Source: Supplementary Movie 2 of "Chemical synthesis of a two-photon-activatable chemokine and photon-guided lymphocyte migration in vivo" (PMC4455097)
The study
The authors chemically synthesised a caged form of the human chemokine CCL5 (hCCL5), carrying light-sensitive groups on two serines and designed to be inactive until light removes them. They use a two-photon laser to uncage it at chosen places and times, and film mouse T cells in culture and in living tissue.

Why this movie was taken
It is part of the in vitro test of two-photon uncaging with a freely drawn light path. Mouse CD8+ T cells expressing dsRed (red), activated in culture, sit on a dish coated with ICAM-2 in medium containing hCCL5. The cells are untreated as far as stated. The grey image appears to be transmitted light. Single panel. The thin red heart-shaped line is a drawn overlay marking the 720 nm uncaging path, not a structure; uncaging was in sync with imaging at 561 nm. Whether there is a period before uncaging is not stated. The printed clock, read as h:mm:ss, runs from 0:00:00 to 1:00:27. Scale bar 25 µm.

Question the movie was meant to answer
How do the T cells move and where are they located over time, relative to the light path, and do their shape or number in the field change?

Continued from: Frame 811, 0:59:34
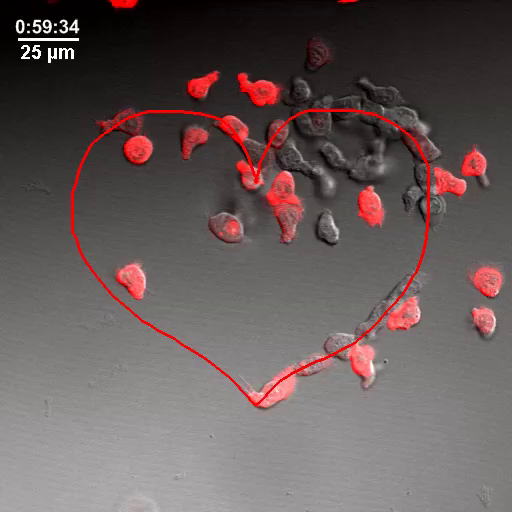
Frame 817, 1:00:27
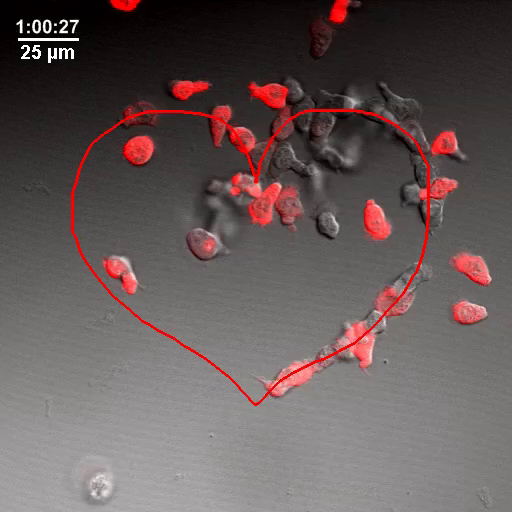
The T cells end the hour still homing to the light path and crawling along it. The tip cell climbs the right arm by about 8 µm, leaving the tip empty, with thin threads, probably retraction fibres, at its rear. Two outside cells press onto that lower right file, and one dims over its centre within 53 seconds, again consistent with bleaching. Another covers about 14 µm toward the right shoulder, trailing its tail outward, while an interior cell reaches the left arc. The lower-left cell I described as running inward now edges back toward the flank.

A dim interior cell moves about 12 µm farther from the notch, so capture remains partial. The shrunken cell at the notch now appears as several separate dsRed-bright lobes, probably blebbing or breaking up, so light damage or cell death there cannot be excluded. The granular, round cell almost without dsRed, well outside the lower left flank, is probably unattached or dying.

Roughly 20 cells now touch a line that began empty, mostly on its right side. This fits CCL5 biasing protrusion and adhesion, but excluding laser or crowding effects needs a control without caged CCL5.

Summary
Activated CD8+ T cells crawl on ICAM-2, probably through LFA-1, by pushing out actin-driven fronts and retracting their rears. CCL5 uncaged along the light path probably biases where those fronts form and strengthens adhesion, most likely through CCR5. At 0:00:00 the cells were polarised in mixed directions and none lay on the line. The first visitors crossed or brushed it and left, and only a few were on it at 0:08:53. By 0:13:20 seven overlapped it, and one that arrived alone had stretched from about 20 to 35 µm along the right arc. About 16 overlapped it at 0:21:20, 18 at 0:28:27 and roughly 20 touched it at the end.

The cells did not stay put. They filed along the path in both directions, rounded its corners (clearest at the tip, 0:57:47–0:59:34), left and sometimes returned. The notch cluster formed and dispersed twice, and the left side repeatedly filled and emptied, while the right stayed crowded. Cells on the path often lost dsRed, within one to three minutes on the right but far more slowly on the left, yet many kept crawling, which suggests bleaching more than death. One bright cell at the notch does shrink and break into lobes at the end.

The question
The movie answers the descriptive question clearly but the cause only partly. The T cells move from scattered positions onto the light path and travel along it, with incomplete, reversible capture (0:00:00 against 0:13:20, 0:35:33 and 1:00:27). Many elongate and bend along the line, while some round up or lift off. The number in the field dips from about 22 to 18 by 0:08:53, then rises to roughly 45–50 by 0:43:34 as cells arrive. The cells' behaviour fits local CCL5. In the same study's two straight-line movies, where uncaging starts at the second minute, cells likewise gather and stretch along the line afterwards. None of these movies shows light without caged CCL5, and this one has no marked start of uncaging, so laser effects, cell contact and chance encounters remain possible.

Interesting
First, cells keep accumulating on the right while the left side empties, although the path is drawn along both. Uneven light is a strong candidate: right-flank arrivals lose over 80% of their dsRed within one to three minutes, left-arc cells take six to eight minutes to lose about half, and both straight-line movies also crowd toward the same side of the field. Early arrivals may add to it by recruiting others; in other work, mouse cytotoxic T cells that had engaged targets secreted CCL3 and CCL4 and drew in more cells through CCR5 (PMC7669268), though no targets are present here. I am moderately confident that the dose is uneven, less that it explains the crowding. Test: map the light dose, mirror the path, and mix in cells lacking these chemokines.

Second, dark cells gather inside the right flank and near the notch, off the line, some blurred as if lifted from ICAM-2. Receptor desensitisation, crowding or photodamage could explain this. The displacement is clear, the cause uncertain. Test: image CCR5 internalisation and viability, at lower cell density and without caged CCL5.

Third, cells travel both ways along the path, so the source seems to align crawling without setting its direction. I am fairly confident of the behaviour, less of the mechanism. Test: track cells with an actin reporter, varying scan direction and speed, with CCR5 blocked.

